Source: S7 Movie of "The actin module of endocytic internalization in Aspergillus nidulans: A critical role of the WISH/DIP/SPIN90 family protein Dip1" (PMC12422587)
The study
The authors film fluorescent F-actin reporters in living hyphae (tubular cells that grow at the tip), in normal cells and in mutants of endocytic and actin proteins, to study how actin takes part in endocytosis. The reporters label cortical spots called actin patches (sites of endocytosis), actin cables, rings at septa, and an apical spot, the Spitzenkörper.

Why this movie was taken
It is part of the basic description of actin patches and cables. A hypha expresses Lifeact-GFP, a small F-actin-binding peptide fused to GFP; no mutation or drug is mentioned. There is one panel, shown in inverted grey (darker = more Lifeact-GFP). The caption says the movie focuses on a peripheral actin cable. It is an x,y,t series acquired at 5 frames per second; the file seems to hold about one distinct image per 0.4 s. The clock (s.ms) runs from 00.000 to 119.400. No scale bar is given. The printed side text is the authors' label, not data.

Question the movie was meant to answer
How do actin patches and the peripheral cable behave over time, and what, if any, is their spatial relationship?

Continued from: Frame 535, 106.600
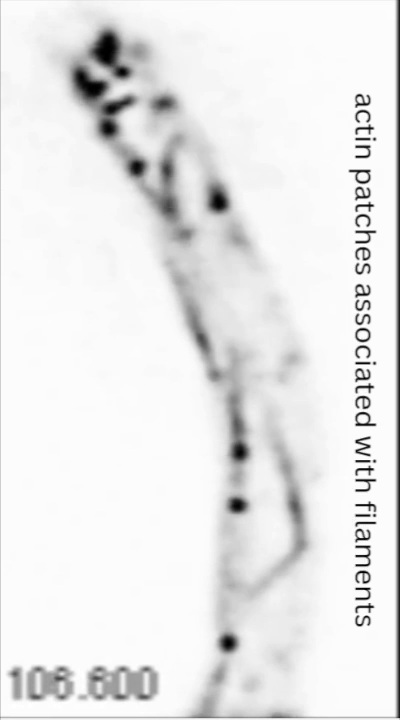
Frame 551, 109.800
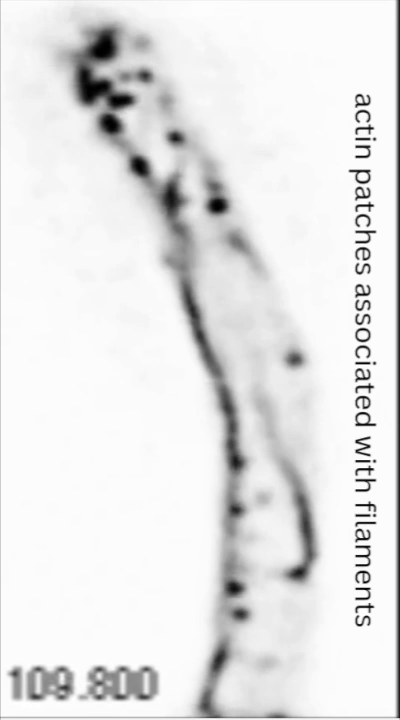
The hypha rebuilds its peripheral cable on the main flank: separate segments join by 109.8 s into a continuous cable running through two existing patches, which weaken as it forms. Bundling or elongation of neighbouring filaments fits better than one new cable growing from the tip. The patch behind them moves apically and inward, leaving the end of the basal cable, so it is not fixed to the cortex.

A patch also forms where a filament touches this flank, and then outlasts the contact. The kinked cable's thin arm, crossing from the opposite side, reaches the main flank by 107.2 s, and a spot appears at its end. The arm then fades from that side, largely gone by 108.8 s, while the spot remains and strengthens. Patch assembly at the anchor fits best, though F-actin left by a detaching bundle is possible. The kinked cable shortens to a dense hook, probably by retraction and bundling.

On the opposite flank, one spot strengthens from 107.2 s but disperses by 109.4 s into a short streak, fast for a complete patch cycle and perhaps bundle remodelling. A patch farther back appears and persists.

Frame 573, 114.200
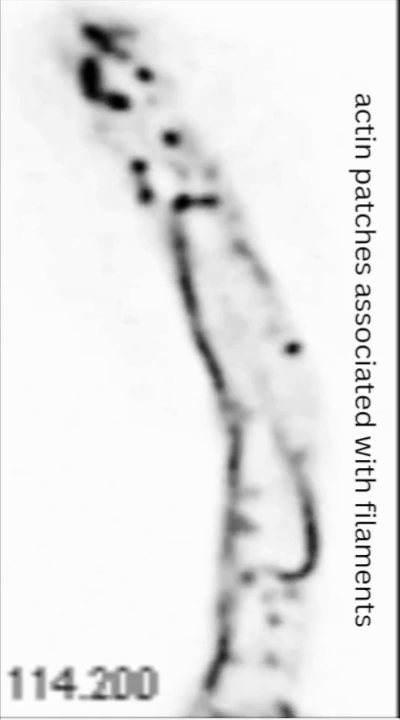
The hypha again joins its two flanks through F-actin near the tip, here by bridging existing spots. A spot condenses at the apical end of the rebuilt main cable by 110.6 s, facing an established patch on the opposite flank; a thin filament links them by 112.8 s and becomes a dense bar as the patch weakens. New assembly or bundling could build this bridge, and patch F-actin may be remodelled into it. The main cable's end meanwhile lies away from its own cortex, where a new spot appears at 112 s and strengthens, resembling patch assembly where a cable recently lay.

Farther back, the main cable persists while its patches go. Of the two near the hooked cable's former contact, one is gone by about 111 s; the other dims and drifts inward, supporting endocytic internalization over a static bundle remnant. The hook's end loses its dense spot as its arm extends from the opposite flank toward this fading patch by 114.2 s, so renewed contact does not rescue it at once. Apical clumps partly fuse.

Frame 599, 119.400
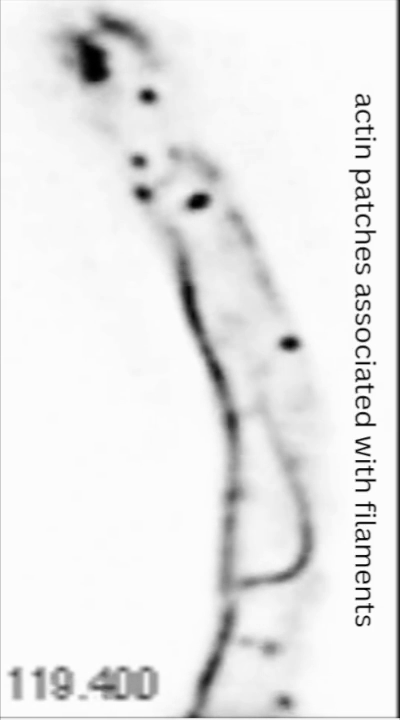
The hypha breaks its latest bridge and condenses it into a free body. The transverse bar parts from the main cable by about 116.8 s, then shortens to a compact oval by 118.6 s while the cable's apical end thins. Contraction or compaction of bundled F-actin explains this better than a new endocytic patch. Just ahead, a central spot moves slightly basally, then fades after 117.6 s; a faint curved filament toward the opposite cortex occupies its site by 119.4 s, perhaps exposed as patch actin disassembled.

Farther back, the hook's arm meets the dimming patch on the main cable at about 116 s; the patch brightens for a moment, then is gone within half a second. The arm later reaches the main cable, which thins just behind the contact. Contact therefore did not preserve this patch. Two cortical spots on the main flank near the tip and one patch opposite stay at the cortex throughout, behaving like anchored patches. Apical clumps compact beside a curved band.

Over the movie, patches and cables meet repeatedly, but visible contact is neither constant nor needed for patch persistence.

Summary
The hypha runs two F-actin systems side by side. From other work, formin-built cables serve as tracks for secretory vesicles, while Arp2/3 builds short-lived endocytic patches. Lifeact-GFP labels both, so here they are told apart only by shape and behaviour.

Behind the apical collar, spots turned over individually, staying detectable for a median of about 6 s (middle half 3–8 s; about 90 followed from start to end), usually strengthening and fading almost in place; passage through the single focal plane shortens some. Some moved inward as they dimmed (about 11, 31, 39 and 111 s). The peripheral cable lasted longer but was not static. It opened a beaded gap from 27 s, lost and only briefly regrew its basal segment (45–56 s), lay away from the subapical cortex from 71 s, was weak by 96 s, and was rebuilt on the same flank by about 110 s from separate segments. A second cable formed opposite from about 10 s, and F-actin repeatedly bridged the flanks. Apical F-actin lay a little over half a hyphal width farther forward at the end, probably through tip growth, though a small shift of the whole hypha may contribute. High Lifeact expression slows cable dynamics in this fungus [PMC4860496], so cable rates here may be underestimates.

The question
The movie answers partly. Patches are brief; the cable is a longer-lived, constantly remodelled scaffold. They often meet: spots appeared where filaments met cables (32–36 s), on a crossing strand (55–56 s), on a basal filament (99.4–101 s) and at a filament's cortical end (107–109 s), and moving patches reached filaments (3–6, 11–12 and 32 s). In budding yeast, internalized vesicles ride cables for only a few seconds [PMC4775215], so brief meetings could be functional.

Contact is neither constant nor visibly required. Patches outlasted filaments (17.6–20.8, 62 s), preceded them (79.6 s), or vanished during or soon after contact (68.8, 116.2 s). New spots were not detectably more frequent beside a visible filament: about 38% had one nearby 2 s before they appeared, against 33% at the same places at other times, although the faintest filaments escape such a count. In the same study's movie of a formin (sepA1) mutant, patches are plentiful without visible cables.

A dynamic association is therefore real as a series of meetings, but this movie does not show that it exceeds chance or that cables seed patches. One focal view and one reporter cannot exclude unseen filaments or separate patches from bundle knots.

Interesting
1. *Bridges between cables condense into spots or compact bodies* (30–32, 66–68, 76–78, 116–119 s), and two such stubs rejoined into one bar at about 37 s. Some "patches" may be contracted bundle remnants. Condensation is clear; its cause is uncertain. Filming an Arp2/3 subunit or endocytic coat protein together with Lifeact would distinguish them: in the study's ArpC1-GFP movie only spots are visible. Tropomyosin, which does not label patches [PMC4860496], would be positive evidence for a cable, but its absence would prove little.

2. *Filaments seem to find cortical patch sites* (79.6, 106.6 and 116 s). Patches may capture or anchor cables, so the relationship could run both ways. Confidence is low to moderate, because chance meetings are likely in so narrow a cell. Compare contact frequency and duration with randomized positions in fast three-dimensional movies, and repeat with patch assembly blocked.

3. *The strong cable ends behind the subapex at 119.4 s, although at 0 s it reached the apical F-actin.* Cables may be rebuilt as the tip advances, or this one left focus. Confidence is low. Track the cell outline and exocytic vesicles in volume, with formin activity reduced, to test whether delivery and growth change when the cable withdraws.

